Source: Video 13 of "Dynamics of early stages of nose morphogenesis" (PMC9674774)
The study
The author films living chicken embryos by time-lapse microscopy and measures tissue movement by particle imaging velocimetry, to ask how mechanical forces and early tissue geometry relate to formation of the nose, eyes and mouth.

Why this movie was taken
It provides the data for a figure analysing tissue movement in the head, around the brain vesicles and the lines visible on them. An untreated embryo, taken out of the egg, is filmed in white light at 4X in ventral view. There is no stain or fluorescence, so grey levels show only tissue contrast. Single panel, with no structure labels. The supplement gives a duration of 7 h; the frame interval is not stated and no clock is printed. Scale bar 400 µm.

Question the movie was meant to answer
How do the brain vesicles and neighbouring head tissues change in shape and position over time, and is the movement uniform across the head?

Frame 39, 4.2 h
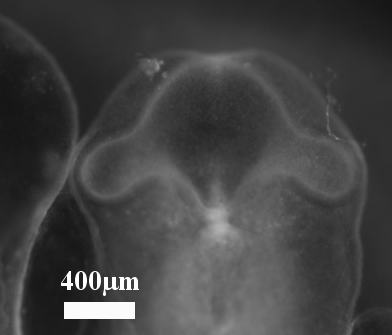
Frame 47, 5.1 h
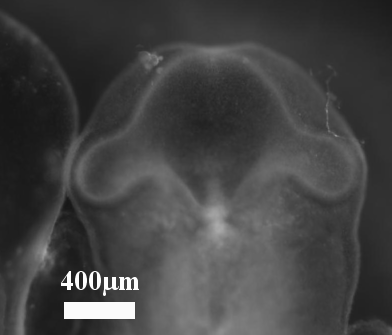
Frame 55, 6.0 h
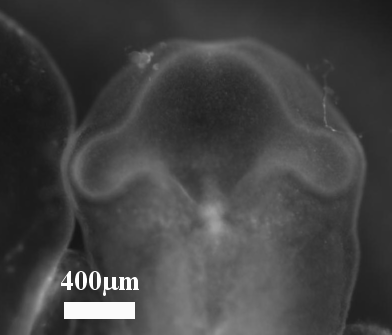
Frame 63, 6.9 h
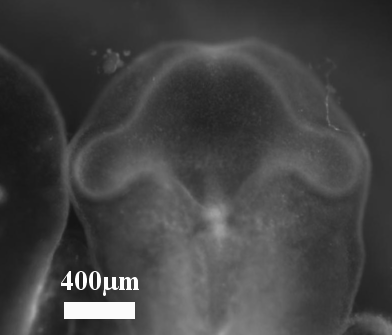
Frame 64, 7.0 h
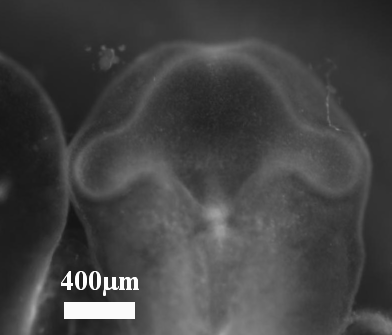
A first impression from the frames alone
A thin arched web bridges the neighbouring tissue and the head, retreats rearward after contact, then reverses. Seen: a faint arch crosses the gap from the first hour and is clear from about 3.8 h, though no note describes it. From about 4.1 to 6.0 h its free edge moves rearward by roughly 300 µm, leaving a black triangle behind the contact. The dense ragged knot on the neighbour's edge moves rearward with it by a similar amount between 4.8 and 6.0 h. After 6.1 h the web creeps slightly forward and fades, while the neighbour withdraws. Inference: web and knot are probably one membrane, such as an extraembryonic or proamniotic fold, whose tension or slack couples the neighbour to the head flank. The knot would then be gathered membrane rather than contraction of the neighbour itself. Alternatives are a membrane lying in another plane and merely appearing to bridge, or the web sinking out of focus.

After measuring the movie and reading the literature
Thin membrane swings behind embryo's head during contact
In one filmed chick embryo, a thin sheet in the gap between the head and loose tissue beside it moves back about a third of a millimetre as that tissue swings against the head, then creeps forward slightly as it withdraws.

This concerns one event on one side of one embryo. Whether the sheet is attached at both ends, lies at one depth, or carries tension could not be tested from a single focal plane. The proposed link between the sheet and the bright knot was tested frame by frame and was not supported.

In this ventral view, a smooth lobe at the left swings against the optic vesicle at about 4 h. Behind the contact, a thin arched sheet crosses the gap. It is faint in the first hour and crisp from about frame 37. Its edge moves rearward 61 px, about 340 µm, between frames 38 and 55, close to the reader's 300 µm, then returns 40-60 µm, mostly by frame 59. The head drifts only 3-5 px meanwhile. Focus and exposure vary and could explain the late fading, not the displacement. The reader missed an earlier forward phase of about 170 µm, though that blurred arch may be another layer.

The sheet follows the lobe. The lobe's rear edge swings about 175 µm towards the head by frame 55, then backs away. Step-by-step correlations are 0.58-0.78 at three rows, with phase-randomised p of 0.001-0.037; a noisier trace gave 0.34-0.56, and no leader emerges. The knot travels the same net 47 px during the retreat, but its steps do not match (r=-0.16, p=0.70), and it parts from the sheet afterwards. The flank beside the sheet shifts 8-10 px towards the lobe, more than the head drifts. Its step correlation with the sheet is no stronger than that of the opposite flank, so pulling on the head is not shown.

The preparation suggests an ordinary explanation. The supplement says the amniotic sac is torn off around day 2.5, its left side sticks to the head, and the anterior yolk sac is pulled posteriorly. A displaced membrane flap with a thin part in the gap would fit. Video 12 shows comparable strands, but none of five other movies repeats the sequence. Passive carriage by the flap is my inference, at about 70%.

The source passages and Figs 6, 8, 11 and 12a do not show the sheet; Fig. 8 is cropped before contact. The nearest paper opened, PMC3960272, describes proamnion surrounding the head at this stage. What remains new is a small, unreported membrane movement in one dissected embryo.

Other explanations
Likelihoods are judgements and partly overlap.

1) Membrane in another plane, only appearing to bridge: about 20%. For: single focal plane; blurred then sharp arch. Against: it appears to meet both walls in frames 49-57 and covaries with the neighbour edge.

2) Focus or exposure change: about 3% for the retreat, about 40% for the late fading. For: sharpness dip. Against: smooth 61 px path while the head moves only 3-5 px.

3) Web under tension pulling neighbour and head together (reader's coupling): about 12%. For: web-side flank moves 8-10 px towards the neighbour and partly returns, more than vesicle or midline drift. Against: step correlations are weak (-0.26 to -0.50) and no stronger than on the opposite flank (-0.45 to -0.56); no leader; no recoil test.

4) Early forward arch and later retreating arch are different layers: about 35%, affecting only frames before 36. For: blurred band and sharp vault coexist in frames 20-35.

5) Normal amniotic or head-fold advance: about 7%. For: a chorio-amniotic fold is described for Video 1. Against: manipulated membranes, rapid reversal.

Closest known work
Nearest opened: PMC3960272 (keyword passages), chick proamnion and anterior amnion fold at HH10-13 ex ovo. Same: thin proamnion surrounds the head at this stage, affected by culture orientation. Differs: intact membranes on filter paper; the passages read describe no sheet edge moving back and forth beside the optic vesicle. Left as new: only that detail, in one dissected embryo.

PMC9674774 (source; passages, four figures and supplement opened): same specimen and preparation; web not described in what was read.

PMC10241863 (opened, passages): vitelline-membrane tension acts on avian embryonic tissue. Same: membrane-embryo coupling in general. Differs: vitelline membrane (removed here), body axis.

PMC9490332 (not opened; abstract): edge cells expand the blastoderm over vitelline membrane. Differs: free flap here.

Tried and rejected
- Whole-image registration returned zero because of the scale bar; patch tracking used. The first frame differences suffered uint8 wrap-around and were redone.
- Automatic web path locked onto the contact zone; replaced by pocket segmentation (21) and a guided search (30).
- Knot centroid before frame 44 was contaminated by the scale bar or rear edge; front edge used.
- Pocket apex versus web velocity (r=0.73) did not exceed the circular-shift null (maximum 0.75).
- Knot versus web velocity: no correlation.
- Fixed-width arch sliding in a V: rejected. Some gap readings at y=210, 225 and 240 chose wrong walls and were ignored.
- My first draft said no head-flank response was visible, without measuring it. A check finds a flank shift, but not one specific to the web side.
- The p values are uncorrected for about 12 tests; only web versus neighbour at y=230 (0.001) clearly survives correction.

